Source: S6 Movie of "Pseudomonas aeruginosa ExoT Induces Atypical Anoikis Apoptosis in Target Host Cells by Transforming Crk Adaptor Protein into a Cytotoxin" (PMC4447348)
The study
The authors infect cultured cells with P. aeruginosa strains, or transfect them with plasmids, and use time-lapse microscopy to study how ExoT acts on host cells and whether Crk, a known target of its ADP-ribosyltransferase (ADPRT) domain, is involved.

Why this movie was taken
Crk-/- mouse embryonic fibroblasts were transfected with CrkI fused to GFP (label "pCrk"), then infected at about 10 bacteria per cell. A companion movie uses GFP alone. Green: transfected cells. Red: propidium iodide, which stains nuclei of dying or dead cells; untransfected cells can also take it up. Phase images are left out. Three panels, left to right: ΔU (lacks ExoU, delivers ExoT); ΔU/T(G-A+) (lacks ExoU, ExoT has a mutant GAP domain but a working ADPRT domain); pscJ (secretion mutant, cannot deliver ExoT). One image every 15 min at 200×; printed clock runs from 0 to 15 h. No scale bar.

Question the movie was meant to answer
What happens to the CrkI-GFP cells over time with each bacterial strain, and do the three panels differ?

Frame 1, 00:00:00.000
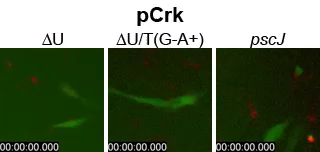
These mouse fibroblasts lack their own Crk, so in the transfected cells CrkI-GFP is the only CrkI. CrkI is an adaptor: its SH2 domain docks on phosphorylated p130Cas and paxillin at focal adhesions, and its SH3 domain recruits DOCK180 and C3G, which activate Rac1 and Rap1 to support adhesion, spreading and survival. *P. aeruginosa* injects ExoT through its type III secretion needle. From other work, ExoT's GAP domain switches off RhoA, Rac1 and Cdc42 [PMC6145893], and its ADPRT domain modifies Crk's SH2 domain [PMC9787417]. Removing ExoU, a fast-lysing phospholipase, leaves ExoT's effects visible. ΔU tests both domains, ΔU/T(G-A+) isolates ADPRT activity, and pscJ shows what bacteria do without injection. Restoring Crk asks whether the ADPRT domain needs this target to harm the cell.

At time zero most CrkI-GFP cells are still attached and intact. Two spindle-shaped cells lie in the ΔU panel, one of them faint; a cell with a long trailing process holds its grip in the ΔU/T(G-A+) panel; and in the pscJ panel a broad spindle cell is spread beside a second, much fainter one. The pscJ field also has a small, compact GFP cell and a condensed body that is strongly positive for propidium iodide and also bright in the GFP channel. That body is probably a transfected cell already dead from transfection or handling, though autofluorescent debris is possible, so some death precedes any toxin effect. Weak propidium iodide spots elsewhere are probably untransfected cells or debris.

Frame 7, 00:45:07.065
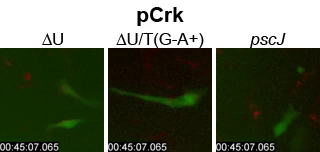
The fibroblast in the *pscJ* panel is migrating. Over 45 minutes it pushes a broad, thin protrusion away from its body, visible by 15 minutes and wider by 30, and then the body follows and narrows behind it. This front probably runs on Rac1-driven actin assembly, the pathway CrkI feeds through p130Cas and DOCK180, though the movie does not show that CrkI-GFP is what drives it. The bacteria alone have not stopped the cell from moving.

The ExoT-exposed cells remain attached and propidium iodide-negative. In ΔU, the lower cell's body becomes a little shorter and thicker between its thin processes; this could be ordinary remodelling or early loss of tension. The ΔU/T(G-A+) cell keeps its long process and barely moves. Injection must follow bacterial contact, and ExoT needs time to act, so an absence of death this early does not separate the strains.

The dead body in *pscJ* shifts and leaves the field by 30 minutes, as a loosely attached corpse would, so its disappearance is not recovery.

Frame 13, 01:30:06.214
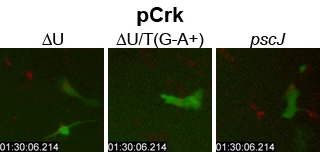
The ΔU/T(G-A+) fibroblast abruptly loses its grip at one end. Its long process holds through 1:15, then shortens into the body by 1:30, leaving a blunt, ragged stub. Such recoil means that adhesions at the tip gave way under tension, which actomyosin can still supply if the mutant GAP domain spares Rho. ADPRT modification of CrkI could have weakened those adhesions, but ordinary tail release is equally possible, especially since the opposite end fans out.

The lower ΔU cell continues the thickening noted earlier: its body is compact by 1:00, between thin processes, one of which looks longer by 1:15. Rho-family inactivation by the GAP domain can produce this collapsed shape in other cells, so early intoxication is now more plausible. Its fainter neighbour stays spread.

The *pscJ* cell keeps migrating, branching into several protrusions before its body fills the upper one. The propidium iodide spot at its tip was already nearby, so it is probably not this cell's nucleus. No followed cell shows clear nuclear staining.

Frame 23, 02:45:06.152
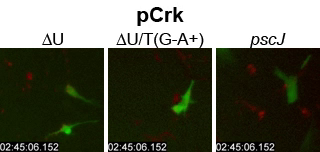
The ΔU/T(G-A+) fibroblast loses a second anchorage and contracts. After the first recoil it rebuilds polarity: its ragged stub sharpens into a tapered arm while the opposite end extends a long process, giving an L shape by 2:00. Between 2:15 and 2:30 the arm collapses into the body, leaving a narrower, brighter cell with short spikes, probably retraction fibres at remaining attachments. Repeated release suggests weakened adhesion, but it does not point to CrkI: in the companion movie, GFP-only cells with ΔU also begin drawing down to compact bodies on thin processes in these hours. ADPRT activity can also modify CRKL and actin in vitro [PMC9787417], and migration could still explain it. The strengthening propidium iodide body beside the cell lies outside the CrkI-GFP outline, so it is probably a dying untransfected neighbour.

In ΔU, the fainter cell retracts strongly, losing about a third of its length by 2:45 as its broad end narrows and its tail shortens. The lower cell stays compact on thin processes.

The *pscJ* cell grows a new branch and retracts its rear, its small compact neighbour elongates into a spindle, and another CrkI-GFP cell begins to edge into the field from 2:15. Without injected toxin, these cells can still spread.

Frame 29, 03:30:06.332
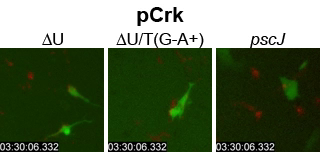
The *pscJ* fibroblast now retracts too, so losing a protrusion cannot by itself be taken as a sign of ExoT. Its branched arms shorten and merge into the body by 3:15, leaving a broad, polygonal cell by 3:30, and its small neighbour, which had elongated, shortens again. Without injection this is probably the resting phase of a migration cycle, and it weakens the case that the earlier ΔU/T(G-A+) recoils reflect modified CrkI.

The ΔU/T(G-A+) cell pauses rather than collapsing further. Its arm stays anchored and its tip flares, forking by 3:30, so adhesion is probably being held or renewed there, while short spikes persist at the other end. The propidium iodide body shifts with it, as a corpse stuck to the cell might.

In ΔU, the fainter cell keeps narrowing and its tail thins; the lower cell stays compact as one process shortens slightly. CrkI-GFP is retained in every followed cell (the brighter background is probably imaging), and none shows clear nuclear staining.

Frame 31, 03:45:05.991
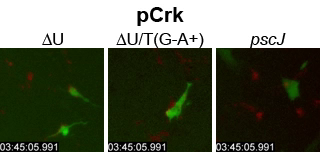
The fibroblasts mostly hold their shapes over these 15 minutes, so no strain has yet produced a decisive collapse. The ΔU/T(G-A+) cell keeps its forked arm tip and the short spikes at its opposite end, while cell and arm shift sideways slightly together. It therefore still has working adhesions and probably tension between its ends. A short side spike now looks separate from the body. It may be a retraction fibre thinned below detection or a fragment left behind, and neither amounts to cell breakdown. The propidium iodide body remains against the cell's flank.

In ΔU, the lower cell's longer process draws in a little further, continuing its slow loss of reach, but both cells keep thin attachments. This fits gradual GAP-driven loss of spreading, although ordinary remodelling is not excluded. The *pscJ* cell stays broad and polygonal, consistent with a migratory pause rather than progressive retraction.

CrkI-GFP persists in all followed cells, without clear nuclear propidium iodide uptake.

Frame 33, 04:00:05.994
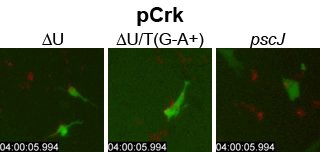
The sharpest change is in the strain that cannot inject: the small CrkI-GFP cell in *pscJ* draws in from a short spindle to a tiny, irregular cluster. It has repeatedly extended and shortened, so this may be another retraction, or rounding of a cell already in poor health. Lack of evident propidium iodide uptake does not exclude early death, because the dye enters only once the membrane leaks. Either way, ExoT is not needed for this behaviour. The larger *pscJ* fibroblast stays broad and polygonal.

In ΔU, the lower cell's longer process shortens again while its body stays compact, extending the slow loss of reach that GAP-driven Rho-family inactivation could explain; its neighbour barely changes.

The ΔU/T(G-A+) fibroblast keeps its forked tip and end spikes, so its remaining adhesions still hold. The apparently separate side spike persists and now points back toward the body, favouring a thin tether over a shed fragment. The brighter background there is an imaging effect, not CrkI-GFP leakage.

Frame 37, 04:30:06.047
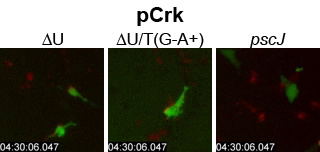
The ΔU/T(G-A+) fibroblast is now shortening gradually rather than recoiling. Its arm draws toward the body while the forked tip stays flared, and the end spikes shrink. The side spike rejoins the flank by 4:30, which supports a thin tether being reeled in over a shed fragment. Contraction is probably outpacing adhesion as anchorages slip. CrkI need not be involved: in the companion movie, a cell carrying only GFP has already rounded into a ball with this same strain.

In *pscJ*, the small CrkI-GFP cell becomes a short rod by 4:15, lying at a new angle, and holds it. It is smaller and more concentrated than the spindle seen at 3:45, so it has not respread, and a loosely held, contracting cell that has turned is as likely as recovery. The larger cell narrows to a tapered end and keeps a thin, dim extension on the opposite side, suggesting that its pause is giving way to renewed remodelling. A dye-positive corpse also reaches the field's edge at 4:30, so the uninjected field is not free of death.

The lower ΔU cell loses more of its long process as its body shifts slightly away from that side, while its neighbour holds. None of the followed cells shows clear nuclear propidium iodide uptake.

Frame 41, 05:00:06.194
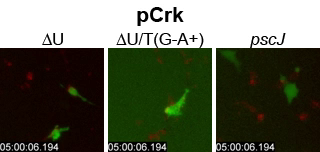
The lower ΔU fibroblast keeps losing reach. Its long process draws in and thickens into a short arm by 5:00, and the body shifts away from that side, so the far anchorage is probably slipping under residual tension. A new short projection rises from the body, so some protrusive activity probably survives, and GAP-driven collapse is not complete. Its neighbour becomes slightly slimmer, with a thin tail.

The ΔU/T(G-A+) fibroblast shortens only slightly and its end spikes shrink, while the arm tip still grips. Propidium iodide signal increasingly overlaps the blunt end of the cell. This probably reflects the adjacent corpse lying against or over it, but early dye entry cannot be excluded.

In *pscJ*, the small cell rounds to a compact dot and loses about half of its CrkI-GFP signal between 4:45 and 5:00, with no propidium iodide focus. It may be leaking, or lifting out of focus as it detaches; either way it is failing without injected toxin. The dye-positive corpse at the field's edge has drifted out by 5:00. The larger cell stays broad as its side extension thins to a nearly separate patch, probably joined by a tether too faint to see. Retraction and loss without injection keep the strain contrast tentative.

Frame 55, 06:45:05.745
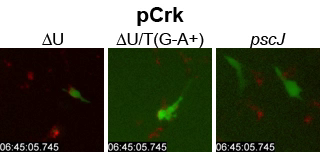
The lower ΔU fibroblast dies, the first clear death with dye entry among the followed cells. It holds its CrkI-GFP in a compact body with one short arm through 5:45. By 6:00 nearly all the CrkI-GFP has gone and propidium iodide marks the same place, brightening by 6:15 and then holding level. Such rapid exchange means that the membrane has failed, releasing soluble protein and admitting the dye. ExoT is the likely cause after such prolonged retraction, although one cell cannot assign the death to ADPRT. Its neighbour keeps its spindle shape and GFP.

The ΔU/T(G-A+) fibroblast retains CrkI-GFP but condenses into a lobed body with small knobs, probably blebs or retraction remnants. A very faint process reaches beyond its arm tip from 5:45, as the tip itself draws back; it could be weak outgrowth or a thin retraction fibre. The propidium iodide overlap fades, favouring a corpse against the cell over dye entry.

In *pscJ*, the larger fibroblast extends a long arm from 5:45, and the CrkI-GFP cell that had lain across the field's edge moves further in and elongates. The small compact cell is gone by 5:15 without obvious dye uptake; detachment or lysis are both possible, so loss there is not ExoT-dependent.

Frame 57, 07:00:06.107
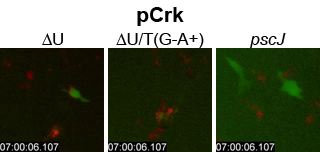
The ΔU/T(G-A+) fibroblast dies. Within one 15-minute interval its body and arm lose nearly all their CrkI-GFP, leaving a faint residue in the body, while a new propidium iodide focus appears near the arm's base and more dye rims the body. The background also dims, but far too little to explain this loss. The membrane has therefore probably ruptured, letting soluble CrkI-GFP out and dye in. The knobs of the preceding condensed stage now look more like blebs than retraction remnants, fitting apoptosis followed by secondary lysis, although nothing here reports caspase activity. Some dye still belongs to the adjacent corpse.

With the GAP domain mutated, ADPRT activity is the likely cause, but one death cannot show that CrkI is required; the GFP-alone movie must test that.

In *pscJ*, the larger fibroblast pulls its long arm back into a broad, GFP-filled body and its companion's lower end fans out, so both keep remodelling. The surviving ΔU cell is unchanged.

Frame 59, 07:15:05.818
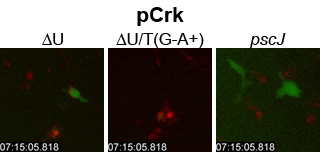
The dead ΔU/T(G-A+) fibroblast continues to take up propidium iodide. The focus near the former arm base brightens into a compact, rounded spot beside the faint CrkI-GFP residue, as expected if dye is binding DNA in a condensed nucleus. This strengthens the case for membrane failure in this cell over signal from the neighbouring corpse alone. The focus brightens although the background has darkened, but that same darkening means any further loss of CrkI-GFP cannot be judged.

In *pscJ*, the larger fibroblast repolarises, extending a broad lobe from one flank while its former pointed tail draws in, and its companion's fanned end narrows into a long, thin process. Both keep their CrkI-GFP, so their protrusion and adhesion machinery still works after seven hours with bacteria that cannot inject.

The surviving ΔU cell barely changes. It retains CrkI-GFP and its thin processes, and the propidium iodide patch at its flank does not spread, so ExoT-exposed cells are dying at different times, perhaps reflecting unequal toxin dose.

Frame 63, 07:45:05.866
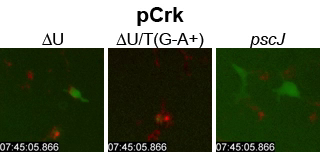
The *pscJ* fibroblasts keep turning over their protrusions. The larger cell holds its broad flank lobe until 7:30, then resolves it into two thin projections by 7:45. The membrane between them has probably drawn back while two adhesion sites kept their grip. Its faint former tail is nearly gone by 7:30. The companion cell shortens at its upper end while its lower end appears to spread again, so it is still redistributing its attachments. Both retain CrkI-GFP; their weaker contrast at 7:45 comes from the raised background, not from leakage.

The dead ΔU/T(G-A+) cell changes little. Its compact propidium iodide focus stops brightening, probably because dye binding is near its limit, and it shifts slightly together with the faint CrkI-GFP residue. No shape recovery or refilling with CrkI-GFP follows, as expected after lasting membrane failure.

The surviving ΔU cell keeps its GFP-filled body and thin processes, with only slight blunting of one tip. Its flank dye still does not spread, so its membrane appears intact despite prolonged exposure.

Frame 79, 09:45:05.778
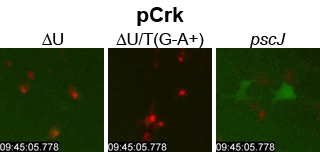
The last followed ΔU fibroblast dies. Its body is rounder and dimmer at 8:15, with one process gone, and by 8:30 its CrkI-GFP has disappeared and a compact propidium iodide focus fills the former body. Its membrane has therefore failed and dye has probably reached condensed nuclear DNA. This cell too had retracted long before, but it then held a short spindle for about four hours, so retraction does not set the time of death. Its delay after its neighbour may reflect a lower toxin dose or later injection.

In ΔU/T(G-A+), propidium iodide foci appear where no CrkI-GFP cell was visible: one at 8:00, a second by 8:30, and a third beside the corpse by 8:45. ΔU gains one at 9:45, where only weak dye had been. These are probably untransfected, Crk-null cells, which cautions against assuming that all death here requires Crk. No bright new focus appears in *pscJ*.

Both *pscJ* fibroblasts keep CrkI-GFP and remodel: the larger draws in a side projection, and its companion shortens its upper tip while extending sideways. All three followed ExoT-exposed cells have now died, which sharpens the strain contrast.

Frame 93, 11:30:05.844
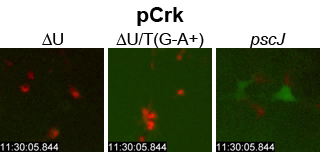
In ΔU/T(G-A+), more dye-permeable nuclei probably join the remains of the dead CrkI-GFP fibroblast. The propidium iodide bodies around it hold their arrangement at first, the brightest one becoming more diffuse by 10:15. By 10:45 they have regrouped, with the small separate body apparently drawn into the cluster and a new bright lobe below, and by 11:00 they form a larger, lobed mass. Total dye signal in the mass rises by about 70% between 10:30 and 11:00. Clumping of existing corpses would move dye without adding it, so at least one more cell nearby has probably become permeable. No CrkI-GFP cell was visible there, so it was probably untransfected. Overlapping bodies no longer show which nucleus belonged to the followed cell.

In ΔU, the propidium iodide foci stay almost in place and no CrkI-GFP cell reappears, so membrane failure there is lasting.

Both *pscJ* fibroblasts remain alive and hold CrkI-GFP. The larger draws in its lower projection by 10:15 and extends a pointed opposite corner, while its companion slims but keeps its upper arms. After 11.5 hours, bacteria without injection have not ruptured these two cells.

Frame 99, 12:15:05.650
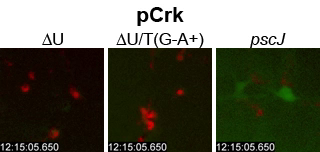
The larger *pscJ* fibroblast is rounding up its body while staying anchored. Its triangular body keeps its corners at 11:45, loses definition by 12:00, and becomes compact and oval by 12:15, with a tapered arm still reaching toward its companion and a short process opposite. Actomyosin contraction has probably drawn in the broad edges between remaining adhesions. Retained CrkI-GFP and the lack of new propidium iodide in the body favour another remodelling step, though early rounding before death cannot yet be excluded. The companion stays thin and spread.

The ΔU/T(G-A+) corpses hold their lobed arrangement, so the earlier regrouping has stopped and no new death is evident; the abrupt background drop at 12:15 is an imaging effect. The ΔU foci are also static. A faint, irregular GFP-channel patch there is slightly clearer by 12:15, but it is too weak to distinguish a dim cell from autofluorescent debris.

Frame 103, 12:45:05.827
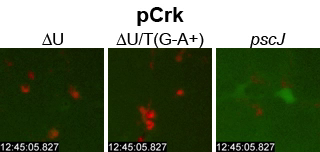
The larger *pscJ* fibroblast does not go on to round up and die. Its oval body becomes angular again by 12:45, with its tapered arm shortened to a blunt corner and the opposite end also drawn in. It keeps bright CrkI-GFP, and no propidium iodide focus forms within it. The compact shape seen at 12:15 was therefore probably a contractile step in remodelling, with the cell now pulling on fewer, closer anchorages, so the concern about early death rounding weakens. Its companion stays thin and spread; its outline is harder to see against the raised background, but without new dye in its body this is not evidence of leakage.

The ExoT-exposed fields hold no recovery and no clear new death. Propidium iodide bodies in ΔU and the lobed ΔU/T(G-A+) cluster keep their places, as expected of permeable corpses. The faint ΔU patch persists without growing, dividing or taking up dye, so it remains unidentified.

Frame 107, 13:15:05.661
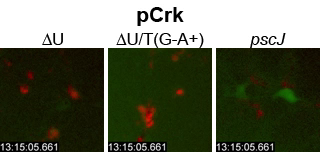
The larger *pscJ* fibroblast is spreading out again along one axis, which supports the view that its earlier rounding was a reversible contractile step. From its angular, drawn-in shape it regains a pointed end facing its companion by 13:00, and by 13:15 it is an arched spindle tapered at both ends, its concave edge probably held taut between two anchorages. New protrusion and adhesion at the tips, with tension between them, would produce this. It keeps bright CrkI-GFP, and the propidium iodide at its edge stays outside its body. Its companion keeps its spread arms.

In ΔU, the nuclei of the two dead CrkI-GFP cells begin to spread: over 30 minutes each dye-stained area grows by about half and its peak weakens, while total dye changes little. A nearby untransfected nucleus stays sharp, so the whole field has not lost focus; the nuclei are swelling, or these corpses are lifting off. In ΔU/T(G-A+), the lobed corpse cluster packs a little more tightly by 13:15, with no clear new death. The faint ΔU patch, nearly lost in the dim 13:00 exposure, returns as a clearer oval, so it is probably a persistent object, but whether a weakly expressing cell or autofluorescent debris remains open.

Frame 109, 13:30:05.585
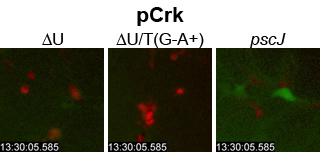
The larger *pscJ* fibroblast continues the elongation that began after its compact phase. Its body shifts slightly toward its companion, with a longer, tapered tip on that side and a thin tail trailing opposite. The leading tip has probably gained new adhesions while the rear anchorage still holds and is stretched. The companion draws its curved side arms into a smaller, star-shaped body with short points, so it is probably exchanging anchorages too, although it is dim against the background. Both keep CrkI-GFP without new propidium iodide in their bodies, so their membranes still appear intact after 13.5 hours without injected toxin.

In ΔU, the two dead CrkI-GFP cells stay in place but their dye-stained bodies go on widening and fading at the peak, while the untransfected nucleus nearby does not. Nuclear swelling would do this, as would these corpses rising off the substrate out of focus. The faint patch is now close to one of them and too dim to identify. The ΔU/T(G-A+) corpse cluster keeps its lobed form without clear new death; the abrupt background drop there is an imaging effect, not loss of CrkI-GFP.

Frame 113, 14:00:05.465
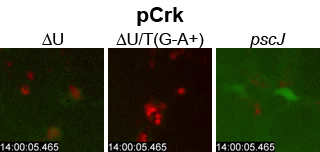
Both *pscJ* fibroblasts are still exchanging anchorages after 14 hours. The larger keeps its arched spindle and a shortening tail at 13:45. By 14:00 the tail is hardly distinct, leaving a blunter rear, while a faint, short projection appears on its lower flank. The stretched rear attachment has probably slackened or let go and new protrusion begun nearby. Its companion changes from a star into a spindle extending away from it, so the drawn-in points noted earlier were probably a step toward repolarising. Both keep CrkI-GFP, with no new propidium iodide in their bodies.

In ΔU/T(G-A+), the corpse cluster loosens: a gap opens between its upper mass and lower bodies by 13:45, a dimmer lobe stands apart, and the mass shifts by 14:00. Loosely attached remains would do this without a new death. In ΔU, the dye-stained bodies of the two dead CrkI-GFP cells reach about twice their 12:45 area by 13:45, with a weak halo in the GFP channel, and then stop widening. The halo may be residual protein or autofluorescence from the remains.

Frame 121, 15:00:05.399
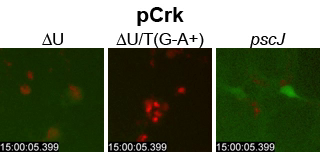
The larger *pscJ* fibroblast is still alive and reshaping at 15 hours. By 14:30 a tapered tail stands out on the side away from its companion and lengthens by 14:45, and by 15:00 the tip facing the companion has drawn in, leaving a teardrop body on a long, thin tail. The tail follows the line of the one that had almost faded, so the cell has probably re-extended along the same track or kept a thread there. Contraction then pulls the body together while that anchorage holds. The companion keeps an elongated shape, though dim. Neither body gains a propidium iodide focus.

The ΔU/T(G-A+) corpse cluster rearranges into several rounded bodies, probably loose nuclear remains of more than one cell. ΔU's dye-positive bodies stay put, the two CrkI-GFP corpses wide and diffuse beside a more compact untransfected nucleus.

By the end, all three followed ExoT-exposed cells have died, while two uninjected cells survive and one small cell was lost. In the companion movie, two ΔU cells and one ΔU/T(G-A+) cell carrying only GFP retract or round up yet keep GFP for 15 hours. ADPRT activity thus probably suffices to kill a CrkI-GFP cell, and Crk probably makes the cells vulnerable, though few cells are shown.

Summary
CrkI links focal-adhesion scaffolds to Rac1 and Rap1 signalling. ExoT can inactivate Rho-family GTPases through its GAP domain and modify Crk's SH2 domain through its ADPRT domain. For the first hours, the followed CrkI-GFP fibroblasts stayed attached and changed shape. The ΔU/T(G-A+) cell recoiled at 1:30 and 2:30, shortened from about 4:00, and condensed into a knobbed body before losing its CrkI-GFP and gaining propidium iodide at 7:00. The lower ΔU cell drew in its processes and ruptured by 6:00. Its neighbour lost about half its length between 1:15 and 4:00, held as a short spindle, and died between 8:15 and 8:30. GFP loss with dye entry shows that the membrane failed, releasing soluble protein, and no cell recovered. Without injection, the larger *pscJ* fibroblast and a companion that entered from about 2:15 kept extending, retracting and repolarising to 15:00, with CrkI-GFP retained. A small *pscJ* cell compacted, dimmed and was gone by 5:15, its fate unknown. Retraction alone was therefore not a sign of death; irreversible membrane failure was.

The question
The panels differ. All three followed CrkI-GFP cells exposed to ExoT died, two in ΔU (by 6:00 and 8:30) and one in ΔU/T(G-A+) (7:00), whereas two *pscJ* cells survived. The frames at 3:45 (intact cells), 7:00 (two deaths) and 12:15 and 15:00 (only *pscJ* cells retaining GFP) show this. Death with the GAP-mutant strain suggests that ADPRT activity can kill a CrkI-GFP cell. This movie alone does not show that Crk is required, but the companion movie supports it: two ΔU cells and one ΔU/T(G-A+) cell carrying only GFP retract or round up, yet keep GFP without dye entry for 15 hours. Another companion, with a doubly mutated CrkI, likewise shows rounding without dye entry in its GFP cells to 12 hours. Only a few cells are shown in each panel, so counts of many cells are needed.

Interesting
First, new propidium iodide foci appear in ΔU/T(G-A+) from 8:00 and in ΔU at 9:45, away from any visible CrkI-GFP cell, and dye in the ΔU/T(G-A+) corpse cluster rises by about 70% between 10:30 and 11:00. No bright new focus appears in *pscJ* after the early hours. Untransfected, Crk-null cells may also die, through another route or later; moderately sure, since dim transfected cells could be missed. Tracking every cell in phase, with a CrkI-positive marker, would test it.

Second, shape collapse and death separate. The second ΔU cell was compact by 4:00 but lived past 8:15, and GFP-only cells collapse and survive. ExoT may shrink cells through Crk-independent targets, such as Rho-family GTPases, CRKL or actin, while modified CrkI triggers death; plausible, but few cells. A CrkI that cannot be ADP-ribosylated, with shape and dye entry scored separately, would test it.

Third, after 12:45 the dye-stained remains of both ΔU CrkI-GFP cells doubled in area with little change in total dye, while an untransfected nucleus nearby stayed compact until near the end. This could be nuclear swelling after lysis or corpses lifting out of focus; low confidence. Focal stacks with a nuclear membrane marker would separate these.

